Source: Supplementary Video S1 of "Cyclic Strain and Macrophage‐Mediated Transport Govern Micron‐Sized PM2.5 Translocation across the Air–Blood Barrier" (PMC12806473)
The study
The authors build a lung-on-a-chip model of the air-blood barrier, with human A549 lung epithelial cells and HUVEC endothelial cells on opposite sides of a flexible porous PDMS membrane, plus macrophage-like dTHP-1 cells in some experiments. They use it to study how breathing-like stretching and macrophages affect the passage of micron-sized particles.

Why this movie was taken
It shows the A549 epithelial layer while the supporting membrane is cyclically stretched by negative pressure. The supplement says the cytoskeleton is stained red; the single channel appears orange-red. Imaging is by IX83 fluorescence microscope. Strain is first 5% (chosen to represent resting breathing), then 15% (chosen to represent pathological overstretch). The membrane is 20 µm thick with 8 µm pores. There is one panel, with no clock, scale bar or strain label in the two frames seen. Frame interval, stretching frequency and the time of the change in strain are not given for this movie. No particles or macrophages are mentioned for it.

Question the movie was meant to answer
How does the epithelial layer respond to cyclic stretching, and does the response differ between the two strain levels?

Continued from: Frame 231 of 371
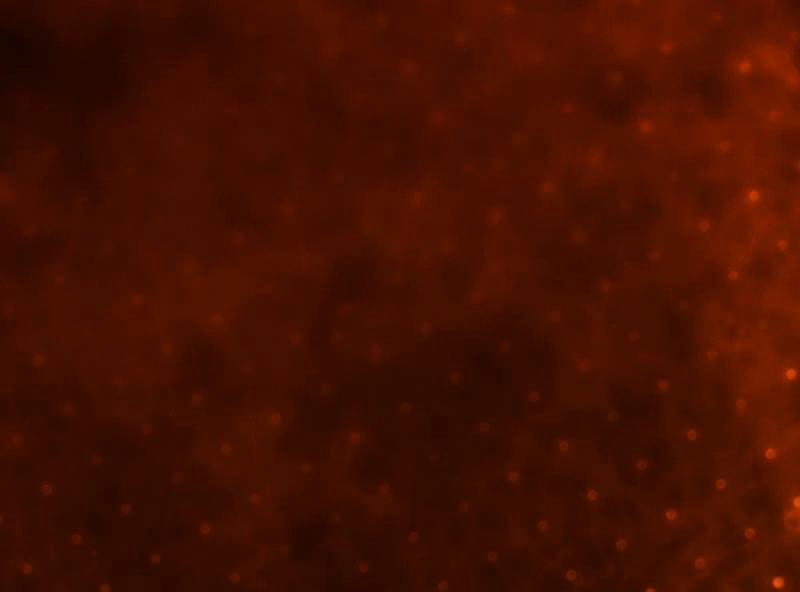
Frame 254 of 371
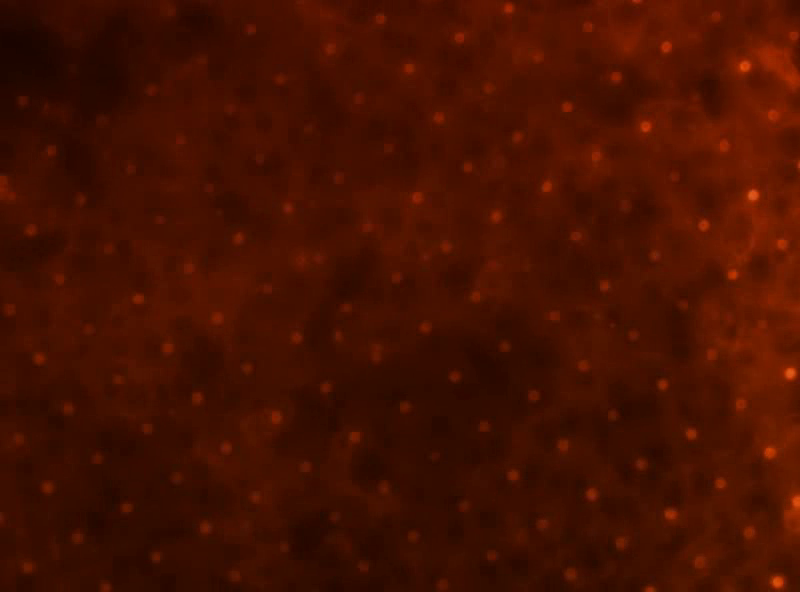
The epithelial sheet swings through both sides of focus in one cycle, so the level posture is mid-travel here. The overshoot deepens briefly, then the membrane drifts back through level over several frames and tilts or bows the other way, where it nearly holds before returning quickly to level. Pores at the brightly stained edge broaden in that phase, but less than at the deepest point of the tilt before the overshoot. Some of the overshoot may therefore reflect the shifted baseline I considered last time. The tilt is still deeper than in the early cycles, so the whole swing has probably grown too, although a single such cycle does not establish the 15% step.

Near the bright edge, the broadened pores keep their level-state spacing to within about 1%, so the A549 cells there show no 5% or 15% strain in projection. Stretch along a slope could be partly hidden from this view.

The small pair in the dark corner reappears during the tilt, confirming that it had only left focus. Larger dark patches return in place, so the bigger excursion leaves no visible gap, though junctions remain unresolved.

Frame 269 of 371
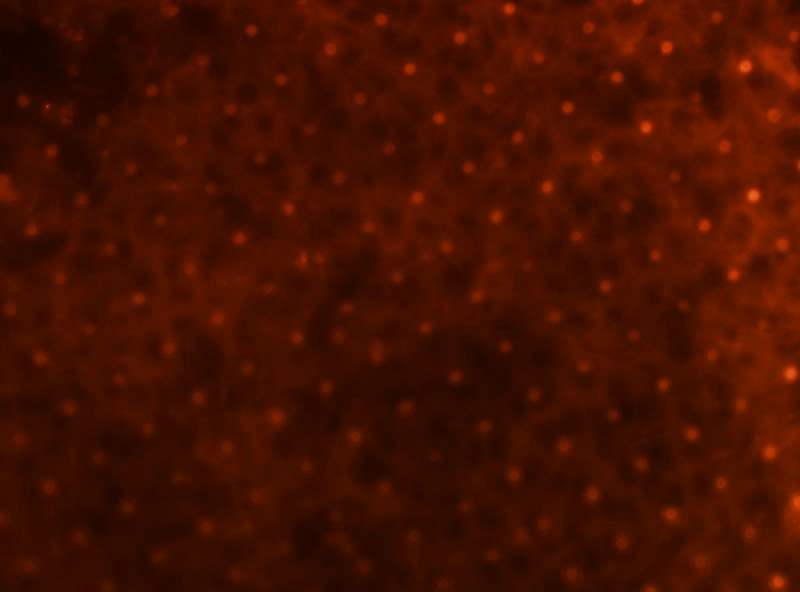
The membrane swings past level again, carrying the epithelial sheet about as far as in the previous overshoot. Nearly all pores fade into haze, with those in the lower far field and along the bright edge last to remain traceable. The sheet returns through level within a few frames, then settles into a slight opposite tilt that changes little by the end. A recurring overshoot of the same depth makes isolated refocusing less likely and suits larger pressure swings. The opposite tilt is so far shallower than last cycle's, however, so a shifted midpoint remains possible.

The faint pores near the bright edge at peak blur keep their level-state spacing to within about 1%, so A549 cells there still show no projected 5% or 15% strain.

The slight tilt brings the cell layer into focus: a continuous cytoskeletal meshwork surrounds dark ovals, probably nuclei, across much of the upper field. It matches the meshwork seen in early cycles cell by cell. The small pair and larger dark patches return in place, so the swing past level leaves no visible tear, although junctions remain unresolved.

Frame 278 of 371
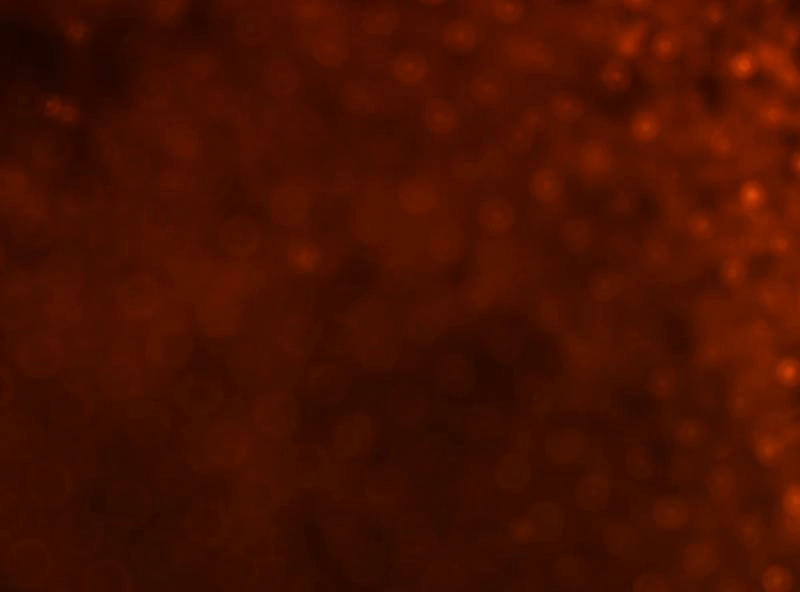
The epithelial sheet is carried quickly from its slight tilt into a deep tilted or bowed posture, then nearly held there. Far-side pores dissolve into faint rings within about three frames, and later blur eases only a little, as expected if pressure switches and the elastic membrane then nearly settles. The shallow tilt in my last note was therefore a stage before the full swing. The return of a deep swing on this side, to about the same depth as in the previous cycle, weakens the shifted-midpoint explanation and favours a larger pressure swing than in the early cycles, though no strain value follows.

Pores remain traceable from the bright edge to the far side, with spacing changed by about 1% at most and, if anything, slightly closer across the tilt. The A549 cells thus show no uniform projected stretch of 5% or 15%, although slope could hide some. The meshwork fades with focus, not demonstrably through actin loss. The small pair stays attached or settled, and large dark patches keep their places; smaller gaps cannot be judged.

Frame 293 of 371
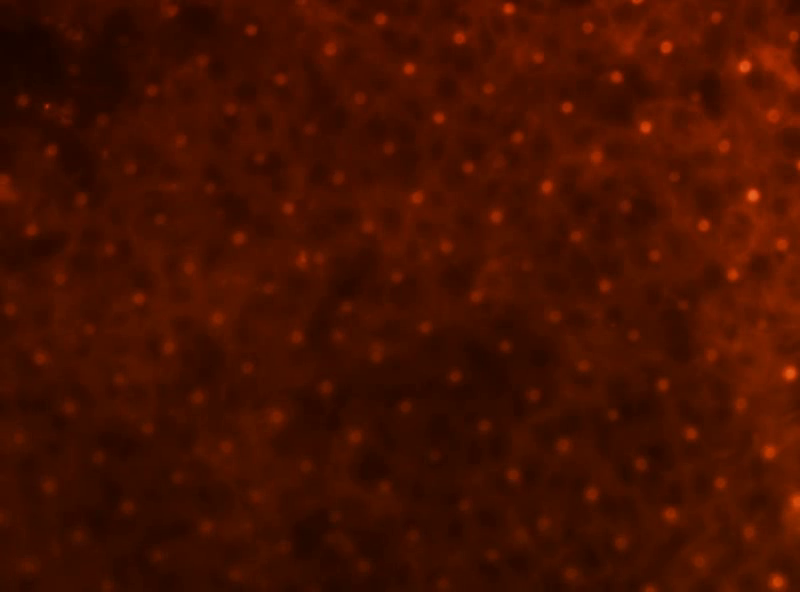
The epithelial sheet rides its membrane out of the deep posture, returns rapidly to level and begins to tilt or bow back the same way. It nearly holds at first, eases slightly, then pores snap into focus across the whole field within about two frames, as expected of an elastic membrane after a pressure switch. Unlike the last few returns, this one shows no deep swing past level, so the overshoot is not a fixed part of every cycle. That weakens my earlier case for a sustained larger pressure swing and leaves the 15% step unidentified.

Pores matched between the deep and near-level postures keep their spacing to within about 1%, on the far side too, so the A549 cells show no projected 5% or 15% strain.

As the new tilt starts, pores soften slightly and the cytoskeletal meshwork around dark ovals returns even on the far side. The cell layer there has therefore survived the deep excursion without a visible tear. Large dark patches keep their outlines, but junctions remain unresolved.

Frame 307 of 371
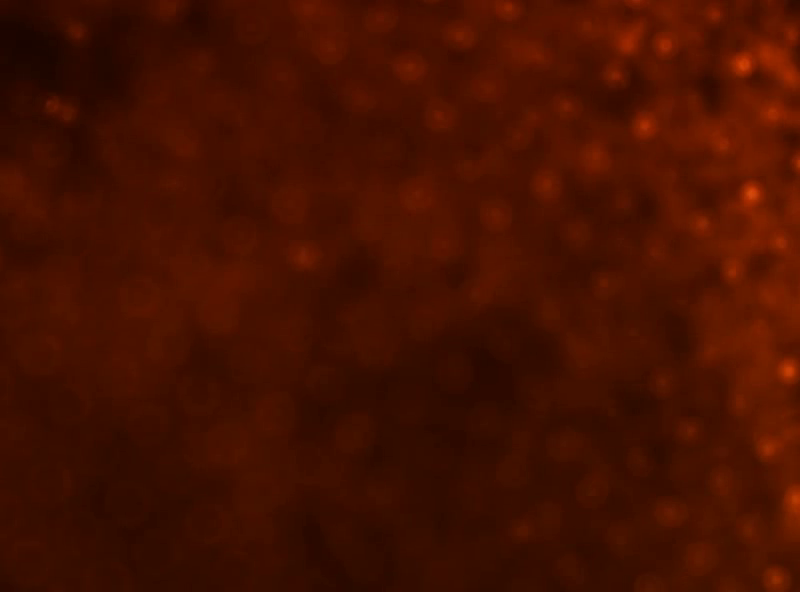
The membrane carries the epithelial sheet into another deep tilt or bow. The layer pauses near level with its cytoskeletal meshwork readable, then far-side pores dissolve into faint rings within about three frames. Blur deepens only slightly after that and then begins to ease, probably elastic settling or the start of recovery. The slow start and fast finish match earlier cycles, and pores at the bright edge remain traceable, so nothing here marks a step to 15% strain.

Pores matched from the bright edge past the centre keep their spacing to within about 1%, so the A549 cells there again show no projected 5% strain. The far-side pores are too faint for a fine test.

The small pair in the dark corner stays compact while the pores around it vanish, and so does a stained spot left of centre. That spot is therefore probably another rounded cell or debris raised off the pore plane, and it too stays attached or settled. The large dark patches keep their places, but blur would hide small junctional gaps.

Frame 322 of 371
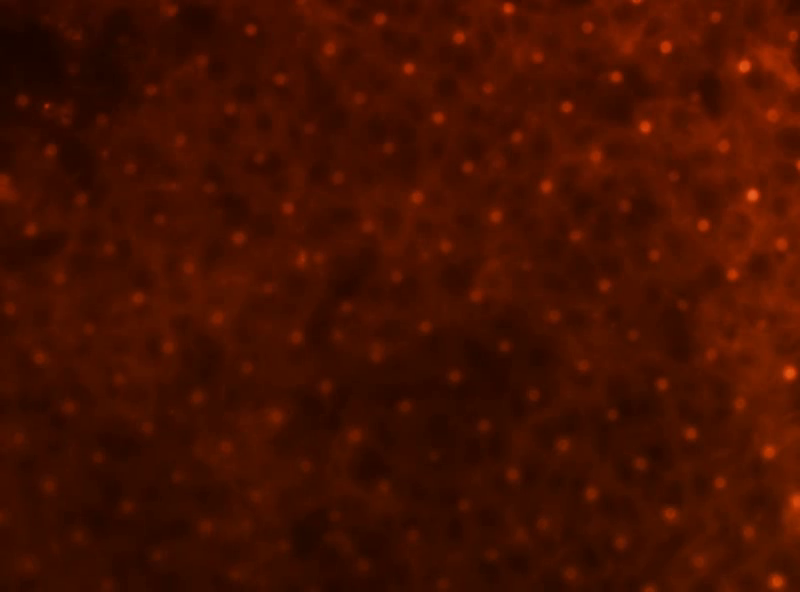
The epithelial sheet is released from its deep posture, swings modestly past level and comes back. It holds the deep tilt or bow a little longer, so the slight easing in my last note was not yet recovery. Pores then snap into focus across most of the field within about three frames. They next fade mainly in the upper field while lower pores stay crisp, and within a few more frames the layer is near level again. This swing past level is shallower than the earlier overshoots. Such variation could reflect uneven pressure or elastic rebound, so it does not identify the 15% step.

Matched pores sit only about 1% farther apart across the tilt in the level posture, which slope foreshortening could explain; the A549 cells still show no projected 5% strain.

Cytoskeletal meshwork around dark ovals returns across most of the field, and large dark patches keep their outlines, so no new tear is visible. The small pair now resolves into an irregular cluster of grains, making debris or a fragmented cell more likely than two intact rounded cells.

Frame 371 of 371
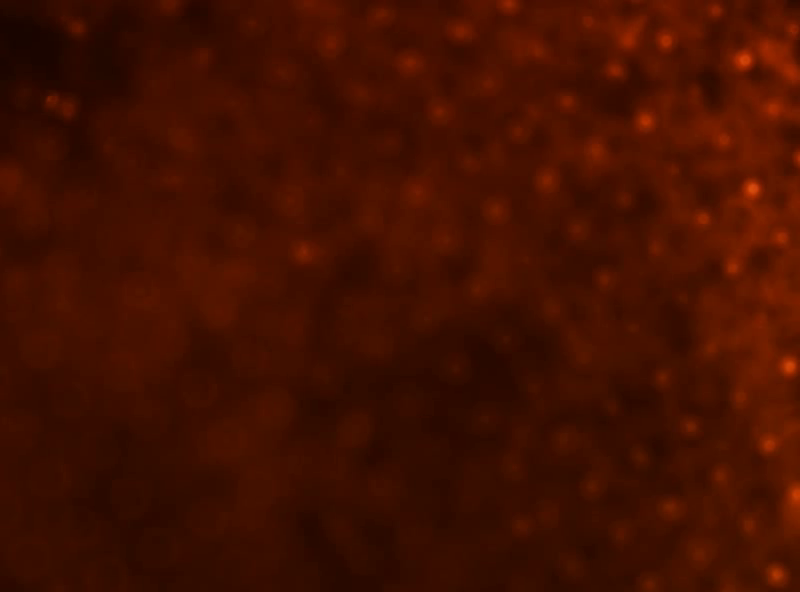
The membrane tilts or bows the epithelial sheet one last time within a few frames, and the sheet then stays in that posture to the end, never returning to level. Instead of fast switches it drifts slowly: pores near the brightly stained edge sharpen, soften again, then sharpen gradually, while the far side stays blurred. During this drift the blur changes by similar amounts near the edge and far from it, so the sheet rises or sinks without clearly changing shape, or it is being refocused. The regular cycling has probably stopped and the held tilt may be its resting or newly set posture, but the movie does not report the pressure.

Compared with the level posture, readable pores have shifted together by about half a pore width, yet their spacing holds to within about 1%. The A549 cells there show displacement, not a projected 5% or 15% stretch.

The grainy cluster in the dark corner blurs into two spots in place, and large dark patches near the bright edge persist. The layer ends without a visible tear, but no strain step could be identified, so this movie does not show whether the cells respond differently to 5% and 15%; small junctional gaps remain untested.

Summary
In the air-blood barrier, epithelial cells anchor actin to their substrate and to each other, so stretch of the membrane should load the cytoskeleton. Here the A549 layer mainly rode its membrane up and down. It came slowly into focus over roughly frames 1-36. From frame 37 to about 327 it moved reversibly between level and tilted or bowed postures, flattening every 18-24 frames at first and every 28-30 after frame 254, with fast switches that suit pressure control. It swung well past level at frames 38-43, about 231-238 and 255-258, and more shallowly at 57-59 and 314-318. The tilted posture deepened gradually to about frame 222, then settled at an intermediate depth, with no sudden step. After frame 327 it stayed tilted and only drifted slowly, as if cycling had stopped. No clock is shown, so the rate is unknown.

Across all these postures, readable membrane pores kept their spacing to within about 1%, in both directions. Cytoskeletal meshwork around dark ovals, probably nuclei, and the larger dark patches returned in place. The cells therefore showed passive, reversible displacement without visible tearing. Overall signal fell slowly and steadily by about a fifth, in both postures, which is more likely bleaching than actin loss.

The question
The movie answers this only in small part. The layer tolerates repeated membrane motion without visible tearing, detachment or lasting loss of meshwork: near-level frames 64 and 324 match cell by cell, with no local opening beyond about 2 µm if the pores are 8 µm wide. The supplement calls this disruption of the barrier, but none is visible here. The comparison between 5% and 15% is not answered. Pore spacing in frames 24, 269 and 371 agrees to within about 1%, and no strain step could be identified. The growth in swing before frame 222 was gradual, and the deep overshoots near frames 231-258 were not sustained. Slope could hide some stretch along it, but not across it; blur hides cell junctions and small gaps. The stain is unnamed; if the cells were fixed, they could not respond actively at all.

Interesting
1. Membrane pores glow in the stain channel, even in the dark corner with little meshwork (frame 269). A549 processes may enter the 8 µm pores, but trapped dye or endothelial cells opposite would look similar. I am confident these are pores, because they form a square lattice, but unsure what fills them. Confocal stacks with epithelial and endothelial markers, plus a stained cell-free membrane, would tell.

2. The cells may experience bending more than stretch at this site. In another lung chip, negative pressure deflects the cell-bearing membrane out of plane (PMC6360510), and shallow bowing of a thin membrane adds little in-plane strain, so local strain may fall below the nominal value. I am moderately confident. Pore tracking in three dimensions, from clamp to centre, would map it.

3. Dark patches and the sparsely covered corner persist throughout, so they probably predate the stretching. If they are true gaps, particles could cross there regardless of strain. I am fairly sure they persist, but unsure they are gaps. Nuclear and junction staining, combined with local bead-passage maps, would test this.

